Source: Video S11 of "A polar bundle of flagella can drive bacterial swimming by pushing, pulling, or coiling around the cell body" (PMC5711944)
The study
The authors stain the flagella of P. putida, which carries a tuft of helical flagella at one cell pole, and use high-speed fluorescence microscopy to see how the flagella move while cells swim and turn.

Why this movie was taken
It is one of the example recordings of a swimming cell. The strain is KT2440 FliC S267C, whose flagellin has an added cysteine so that Alexa 488 C5-maleimide dye binds the filaments. The dye often also marks the cell body, to a degree that varies between cells. Single panel, greyscale, wide-field fluorescence, in liquid close to the cover slip. The bright bacterium in the upper left corner is a second, non-motile cell; the one to follow is the other. The frame rate of this movie is not stated, no clock or scale bar is visible in the frames supplied, and about half of the file's frames are repeats.

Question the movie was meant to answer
How are the flagella arranged relative to the cell body and the swimming direction, and does this arrangement, or the cell's path, change over time?

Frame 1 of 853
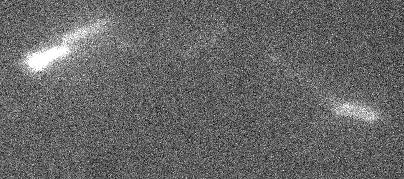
Pseudomonas putida swims with a tuft of helical flagella rooted at one cell pole, each filament turned through a flexible hook by its own ion-driven rotary motor. Rotating together, the filaments can form a bundle whose thrust moves the cell while the body counter-rotates to balance the torque. Earlier tracking showed that this species runs fairly straight, often reverses and can change speed between runs, so motor switching probably alters how the tuft drives the cell. In other polarly flagellated bacteria, a tuft can push from behind, pull from the front or wrap back around the body. Maleimide dye on the cysteine-bearing flagellin makes the filaments visible, so the recording can test which arrangement accompanies each stretch of swimming.

The cell to follow currently holds its tuft extended away from the body: a stained rod carries a very faint, narrow streak from one pole, reaching more than a body length toward the middle of the field. That fits filaments gathered into a loose bundle rather than wrapped, although individual helices are not resolved. If the cell is swimming with the free pole first, the tuft is pushing; one frame cannot distinguish this from pulling. The non-motile neighbour also carries labelled material off one pole, probably its own tuft.

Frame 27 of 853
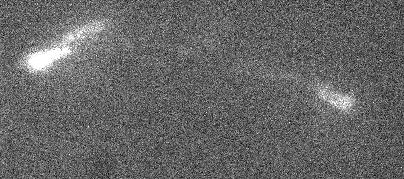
The tuft is now pulling the cell. Over this interval the body advances roughly half a body length toward the side where its faint filament streak extends, so the flagellated pole leads and the free pole trails. The neighbour stays in place, which rules out field drift as the cause, though weak local flow near the glass could still contribute.

While advancing, the body swings repeatedly between shallow and steep tilts, and its angle to the tuft changes with it. The likely cause is torque balance: as the motors turn the filaments, the body must counter-rotate, and a slightly curved rod joined off-axis through flexible hooks would precess as it rolls. The swing covers about 40 degrees and repeats after roughly 18 file frames, passing smoothly through the poses between. The streak stays extended ahead with no sign of wrapping, and the path shows no reversal. If the helices are left-handed, pulling would require clockwise rotation, as reported for this species [PMC9765564], but neither handedness nor motor direction is resolved here.

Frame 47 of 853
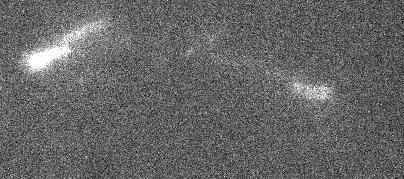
The tuft keeps pulling: the body gains roughly another half body length with its flagellated pole in front, and the filaments still reach ahead for about two body lengths as a thin, loose bundle. Neither wrapping nor reversal occurs, so the motors have probably kept the same rotation sense.

The swinging now looks like true rolling. The rod first sags in the middle, flattens, arches the opposite way, tilts steeply, then returns to its initial tilt and sag. A rigid curved rod turning about the swimming axis would show its bend from opposite sides in this way, whereas rocking in one plane would not invert it. This strengthens the idea that the body counter-rotates against the tuft's torque. One cycle spans about 18 file frames, and the rod moves gradually from each pose to the next, so faster unseen turns are unlikely.

The faint patch beyond the bundle's tip stays put as the cell advances, so it is probably not part of this tuft; it may be a shed filament.

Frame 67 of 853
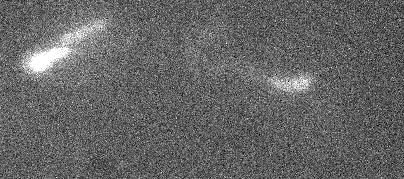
The tuft goes on pulling at a steady pace, with no reversal or wrapping. The body advances about another half body length behind its flagellated pole, and the filaments still reach ahead of it.

The body completes another roll in the same order: sagging, flat, arched, steeply tilted, then sagging again. It again takes about 17 file frames, so the motors' torque and the drag on the cell have probably stayed nearly constant. The two poles swing to opposite sides, so the rod wobbles about its middle instead of trailing from a fixed flagellated end. At the steepest tilt, the faint bundle makes a clear angle with the body, consistent with bending at the flexible hooks.

The filaments nearly vanish when the body lies flat, then become detectable again. Probably they leave focus or blur while turning; this brief fading is not evidence that the bundle came apart. The stationary patch now lies close to the bundle's tip, making the tuft's end harder to identify.

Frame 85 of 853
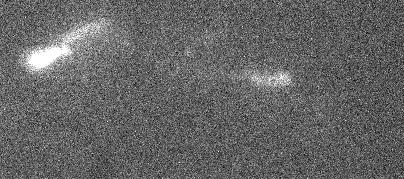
The tuft keeps pulling the cell along a nearly straight path, gaining close to another half body length with its flagellated pole in front. I see no reversal, pause or wrapping, so the motors have probably not switched direction.

The body completes one more roll, from sagging through straight and arched to steeply tilted and back to a shallow sag, again in about 18 file frames. Roll period and forward gain have both stayed similar over successive turns, suggesting that the motors deliver steady torque against a steady drag.

The stationary patch briefly resolves into a thin, oblique line, which favours a detached filament, possibly stuck to the glass, over an extension of this tuft. Faint signal now seems to reach past it, beneath its lower end, so the bundle is probably sliding by. The cell neither stalls nor turns there, so any contact does not visibly hold it back. The bundle is too faint to show whether its filaments are tightly gathered or slightly splayed.

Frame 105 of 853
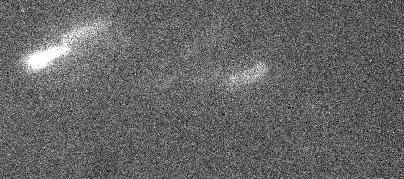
The tuft keeps pulling: the body advances about another half body length behind its flagellated pole on the same nearly straight line, without pausing, reversing or wrapping. The body also goes through one full roll, from sagging through arched to steeply tilted and back to nearly flat, then begins the next by lifting its trailing pole. The period is again about 17 file frames, so the motors' torque and the drag still appear steady.

The bundle's position relative to the stationary filament is now clearer. The oblique line stays put, while the faint signal ahead of the body lies below it and reaches past its lower end, moving forward with the cell. This supports the earlier view that the line does not belong to this tuft and that the bundle slides past it, perhaps at a different depth. The forward signal looks patchy; that could reflect parts of a helical bundle passing in and out of focus, but noise could produce the same appearance.

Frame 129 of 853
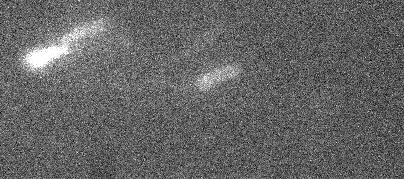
The tuft keeps pulling: the body gains a little over half a body length with its flagellated pole in front, without reversing, pausing or wrapping. The faint bundle again shows ahead of the body, clearest when the trailing pole dips. It then runs downward from the raised leading pole at an angle to the body, and stays close to the line of travel as the body swings back. The thrust axis therefore seems steadier than the body axis, as expected if the rod precesses about the bundle through flexible hooks.

The body goes through about one full roll in roughly 17 to 20 file frames, little changed from before. The brighter end also switches from the leading pole to the trailing pole and back, probably because the ends tip in and out of focus, which supports a three-dimensional wobble.

The leading pole is now passing below the stationary filament without visible deflection, so that filament does not appear to snag the cell.

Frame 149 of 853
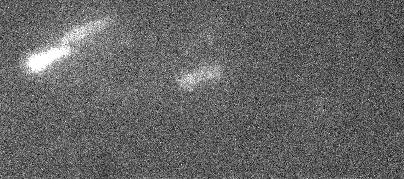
The tuft is still pulling, but the cell has begun to slow. The body gains only about a third of its length over this interval, and from about frame 137 its pace falls to less than half of what it was, although it makes about one more roll of the usual length and width. The motors have therefore probably kept the same rotation sense and similar torque, so the loss of progress more likely reflects weaker net thrust or extra drag.

The tuft's attachment to the leading pole is now easier to see. When the body comes nearly level late in the roll, the faint bundle continues straight from that pole and reaches ahead for nearly two body lengths. Earlier in the same turn, with the leading pole raised, the bundle lies at an angle to the body but keeps close to the line of travel. This again suggests that flexible hooks let the rod wobble around a steadier thrust axis. I see no reversal or wrapping.

As the leading pole swings up, it briefly appears to meet the lower end of the stationary filament, at about the time the slowing begins. The overlap may be only in projection, but contact with the filament or the glass could be what holds the cell back.

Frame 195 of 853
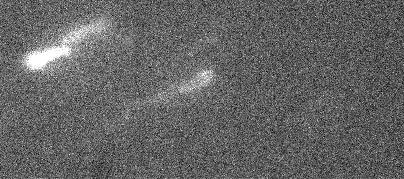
The pulling swim has faltered. The cell gains only about a third of a body length, where its earlier pace would have carried it a little over one, and its flagellated pole still leads. The motors are evidently still turning, because the body keeps swinging between near-level and steep about every 18 file frames, through the same angle of roughly 40 degrees as during the fast run. Body rotation thus continues undiminished while forward progress drops, so either the tuft now yields less net thrust or something resists the cell.

The tuft still extends from the same pole for more than a body length and is neither wrapped nor visibly splayed. It looks sharper than before, with shallow bends that fit parts of a helix. At the end of the interval the rod lies almost in line with it, a pose that recurs in each roll.

A motor stop or switch should disturb the rolling rhythm, and none of that is seen. The small backward steps of the body fall within single swings and cancel over a full turn, so they are wobble. Contact of the body or bundle with the glass or with the stationary filament could add drag without stopping the motors, but the contact itself is not visible.

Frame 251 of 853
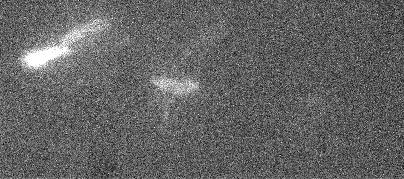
The tuft has abruptly changed its angle to the body, so the cell may be starting to turn. Until about frame 237 it stays nearly stalled, creeping about a tenth of a body length with its flagellated pole in front. The body still rolls about every 18 file frames through an undiminished angle, so the motors are turning steadily right up to the change. The bundle extends ahead and repeatedly shows shallow bends that fit parts of a helix.

The change comes within the last six to eight file frames. The rod swings about 40 degrees to nearly level, while its flagellated pole moves forward and sideways. The bundle, just before in line with the body, shortens, curls under the leading end and drops almost at right angles, now appearing to leave the body a short way inward from that pole. The tuft is thus bending over at its hooks toward the body, as it would at the start of wrapping, although no filament yet lies along the rod. A motor switch is not required: in this species clockwise rotation is reported for both pulling and wrapped tufts [PMC9765564]. Drag from the glass could also help to fold the bundle.

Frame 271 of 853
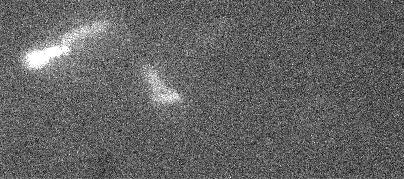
The tuft has folded back along the body, so the cell is very likely entering a wrapped configuration. The filament signal that hung beside the leading pole shortens and fades within a few file frames, and none replaces it ahead of the cell. The body itself meanwhile becomes brighter than it was during pulling, by roughly a third in summed signal, as expected if labelled filaments now lie against the stained rod. The free, trailing end broadens into a brief fork, draws out into a narrow hooked tip, then shows faint material beyond it before thickening again to one side. Filaments running along a turning body and reaching past its free pole would give such a changing outline; a tuft merely out of focus would not brighten the body.

The rod continues the swing that began as the tuft bent over. It turns about another 50 degrees in the same sense, almost 90 in all, while its centre moves roughly a quarter of a body length, flagellated pole still in front. The cell therefore changes heading without reversing. The helix around the rod is not clearly resolved here.

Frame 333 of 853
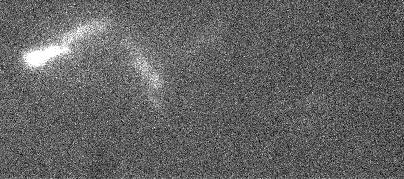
The cell is now swimming slowly with its flagellated pole still leading, and its tuft very probably wrapped around the body. Its centre advances about half a body length over an interval roughly three times as long as the one needed for that gain during fast pulling. The long streak ahead has not returned; only a short, faint taper shows at the leading pole, perhaps the pole leaving focus or the filament bases. At the trailing pole, the outline alternates between hooked and forked or broad, then a thin, angled tail extends past the bright body. Filaments running back along a turning body and projecting beyond its free pole would look like this. The body also keeps its extra brightness, as expected while the filaments lie against it.

The same outlines return about every 22 file frames, with a partial repeat after 11, so filaments and body are still rotating and the slowdown is not motor arrest. Slow swimming is typical of the wrapped mode in this species [PMC9765564], where the coiled filaments can act as a screw along the body. Individual turns of the helix are still not clearly separated, and drag from the glass may add to the slowness.

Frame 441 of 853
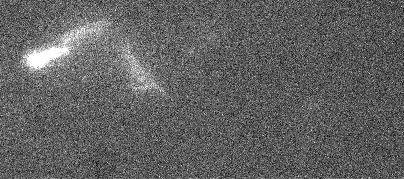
The cell keeps turning but has almost stopped swimming. Its flagellated pole stays near the same spot, and its centre advances only about a fifth of a body length, less than half the gain of the shorter interval before.

The motors are still working, because the free end runs through the same series of shapes again and again: a fork with a thin extension pointing obliquely away, a straight rod with a tail, a broad end, a steep curve the other way, then the fork once more. The fork returns every 22 file frames for several cycles, with a weaker repeat after 11, so rotation stays as regular as in the slow swim. In some poses a brighter oblique band crosses the body and ends in a kink at its side, then appears farther toward the free pole in the next frames. That is what part of a helix wound around a rotating rod would show.

No streak returns ahead, and the extension beyond the free pole recurs, so the tuft is very probably still wrapped. The free end moves more than the flagellated pole, so the cell may be rotating about a held or slow front end. Drag or sticking at the glass, or contact with the neighbour's nearby tuft, could hold it.

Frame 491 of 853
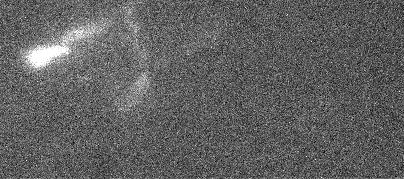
The tuft unwraps and swings out behind the cell, ending the wrapped phase. At first the body stays nearly in place, its outline still changing. Around frame 467 the filaments lift off the middle of the body, and a dark gap opens between them and the rod. For a moment they form a closed loop that still meets the body near both poles. The loop then opens at the free pole: the filaments pull away from it within a few file frames, sweep out to the side while blurred, and come to extend from the flagellated pole, away from the body. By about frame 490 they form a thin, gently curved bundle more than a body length long.

The body swings about 75 to 80 degrees meanwhile and backs away from the neighbour's tuft by about half a body length, free pole first. It also loses roughly a quarter of its brightness, largely because the labelled filaments no longer lie on it, which supports wrapping before.

The probable cause is a motor switch. In this species wrapped tufts are reported to turn clockwise and pushing tufts counterclockwise [PMC9765564], so a change of sense would drive the filaments off the body and let them regroup behind it. Rotation sense is not resolved here.

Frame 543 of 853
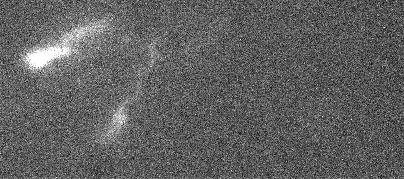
The cell has now reversed, with its tuft pushing from behind. Its centre moves nearly a body length away from the neighbour over several successive steps, free pole leading, while the filaments trail from the opposite pole for well over a body length. This sustained run makes wobble or simple release from the glass a poor explanation for the earlier backward shift. Reversed motor rotation is the likely cause, although filament handedness and rotation sense remain unresolved.

The trailing filaments stay together as a thin bundle that curves first to one side, then the other, with a shallow S-shape in between, as a turning helix would. The body swings from oblique to steep, past vertical, and back through a shallow tilt, and its slight bend inverts on the way, so it still counter-rotates and precesses about the bundle. The swing takes about 40 file frames, more than twice the 18 during pulling, and it passes smoothly through each pose, so faster unseen turns are unlikely. No filaments now appear wrapped: after peeling free, the whole tuft has gathered into the trailing bundle.

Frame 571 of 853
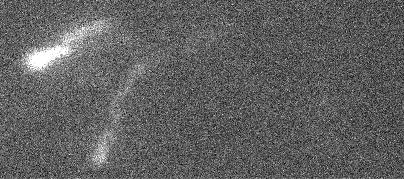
The tuft keeps pushing. The body gains a little over half its length with its free pole leading, still moving away from the neighbour, and the filaments trail from the opposite pole for more than a body length. This extends the reversed run, so the motors have probably held their new rotation sense.

The rod swings from oblique to slightly past vertical, then back to a steep tilt nearly in line with the bundle. During the swing its poles move to opposite sides, as expected if the body counter-rotates and precesses about its middle. Midway, the bundle leaves the flagellated pole at a sharp angle and shows a gentle wave, which fits flexible hooks linking the body to a turning helix; the angle then relaxes without the filaments splaying or wrapping. The swing takes most of about 28 file frames, so the wobble still appears slower than during pulling. The body dims toward filament brightness midway, probably by leaving focus, so its true tilt in depth is unknown.

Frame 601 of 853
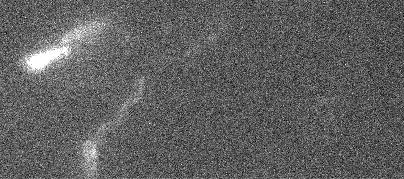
The tuft keeps pushing: the free pole still leads, away from the neighbour, and the filaments trail from the opposite pole for more than a body length. That flagellated pole has shifted by around half a body length, but the leading end is leaving the field, so the cell's gain is hard to judge.

The joint between body and tuft bends to one side, then the other. First the rod drops to a shallow tilt while the bundle stands nearly upright behind it; then the rod steepens to vertical as the bundle leans well over. Body and bundle thus tilt in opposite senses, as expected if both circle a common swimming axis, linked by flexible hooks. The bundle therefore does not keep the steadier line it seemed to hold during pulling. The rod was last near vertical roughly 40 file frames ago, consistent with the slower wobble.

The bundle is now sharper and shows shallow waves, probably part of its helix coming into focus; no splaying or wrapping appears.

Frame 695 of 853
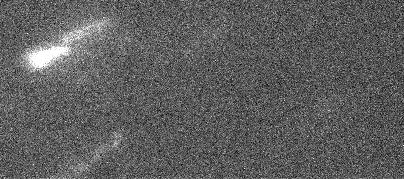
The tuft keeps pushing the cell out of view, so the reversed run has continued without a visible switch back. The flagellated pole shifts by a little over half a body length before it too leaves the field. The bundle's free end then keeps receding from the neighbour, for a total of rather more than a body length. The swimming body is now outside the field, so its speed can be followed only through this swinging tip.

The trailing bundle repeats its swing: leaning, steep with a shallow S-curve, leaning again, then steep and leaning once more. Similar poses return about every 47 file frames, close to the earlier estimate of 40 and still far longer than the 18 during pulling. The bundle moves gradually between these poses, so the slow cycle is real. Probably the bundle circles the swimming axis as the body counter-rotates. The filaments stay together while curving, with no splaying or wrapping. Their brief broadening probably reflects motion and defocus rather than the bundle coming apart.

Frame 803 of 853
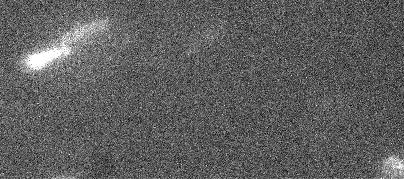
The tuft keeps pushing until its free end has almost left view, so the reversed run shows no visible switch back. The tip recedes a further one to one and a half body lengths, leaving only a trace at the edge. Its progress is uneven because the bundle still swings: it leans, stands steep, leans nearly flat with a curved tip, then steepens again before sinking out of view. Leaning poses recur after roughly 50 file frames, consistent with the earlier 47, so the bundle probably still circles the swimming axis under steady torque. The filaments stay together, but body speed and rotation sense can no longer be read.

A second stained object, probably another bacterium, drifts or swims in at the opposite side while the first tuft is still visible, so it is not the same cell returning. It is broad and probably out of focus, without a resolved tuft. The stationary filament remains in place after the swimmer has gone, confirming that it was not part of its tuft.

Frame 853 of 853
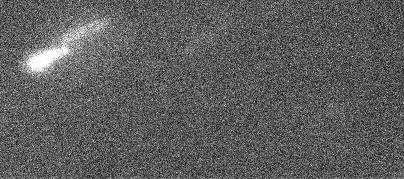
The reversed run carries the last of the tuft out of view, with no visible switch back. The bundle's free end reappears twice as a faint, leaning streak near the lower edge, then is gone about 25 file frames after the previous note and does not return. This brief return fits a tip still swinging around the swimming axis better than a change of direction, though the body and motor direction cannot be seen.

The second stained object slips out at the opposite side, shows again briefly at the edge, then disappears. It may be another swimming cell wobbling or turning there, but drift or movement through focus would look similar. The neighbour and its tuft hold their pose, as expected if its motors are idle or its filaments are stuck to the glass.

Over the whole recording, one polar tuft first pulled the cell, then folded back and wrapped around the body during slow swimming and near-arrest, and finally peeled off and pushed from behind on a new path. Pulling and pushing are well supported by the leading pole. Wrapping is strongly supported by the folding of the tuft, the brighter body and the loop that lifted off it, although separate turns of the helix were not clearly resolved.

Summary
Pseudomonas putida swims by turning a tuft of helical filaments at one pole; the body counter-rotates, and flexible hooks let body and bundle tilt separately. Times are file frames, because frame rate is unknown and about half the frames are repeats. From frame 1 to about 135 the extended tuft pulled the cell steadily, about half a body length per 20 frames, flagellated pole first, while the curved body rolled about every 18 frames. From about 137 to 240 progress fell to a third of that pace or less, although the roll kept its rate and width and the bundle stayed extended. Between about 245 and 271 the tuft bent over and folded back along the body, which brightened by about a third and turned almost 90 degrees. From 271 the wrapped cell swam slowly, flagellated pole first, and nearly stopped by 441, its outline repeating every 22 frames. At about 467 to 485 the tuft lifted off as a loop, let go of the free pole and swung out behind. The cell then swam free pole first, pushed by the bundle, until the tuft left view by about frame 830.

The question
The movie answers this well for arrangement and path, but not for motor direction. The order is pulling (for example frame 105), then wrapped with the flagellated pole still leading (frames 271 to 463), then pushing (frames 491 to about 830). Pulling and pushing are shown by which pole leads. Wrapping rests on the tuft folding back, the brighter body, filaments projecting past the free pole, and the loop that peeled away at frame 469; separate turns of the helix were not clearly resolved. The path changes at both transitions: wrapping came with a turn but no reversal, unwrapping with a reversal onto a new heading. Rotation sense was never seen. In this species clockwise rotation is reported for both pulling and wrapping, and counterclockwise for pushing [PMC9765564], so only the second transition needs a motor switch.

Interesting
First, the cell slowed about 100 frames before its tuft folded, with the roll unchanged. Extra load near the glass or at the stationary filament may have brought the pulling tuft to an instability. A model finds a torque threshold between pulling and wrapping that depends on hook stiffness [PMC9021275], and wrapped runs become commoner in viscous medium [PMC9765564]. I am unsure; one event cannot separate cause from coincidence. Measuring speed and distance from the glass before many wrapping events would test it.

Second, the body's swing took 18 frames during pulling but about 47 during pushing. The slow swing is well resolved here, but its cause is not: motor speed, or the way the hooks couple body and bundle, may differ with rotation direction. Measuring body and bundle rotation together in many cells at a known frame rate would settle it.

Third, the wrapped cell nearly stopped close to the neighbour's tuft, then left by pushing on a new heading. In agar this species often leaves traps by a reversal [PMC12205082], so unwrapping may help escape, but here this is a guess. Comparing escapes by wild-type cells and direction-locked motor mutants among micropillars would test it.

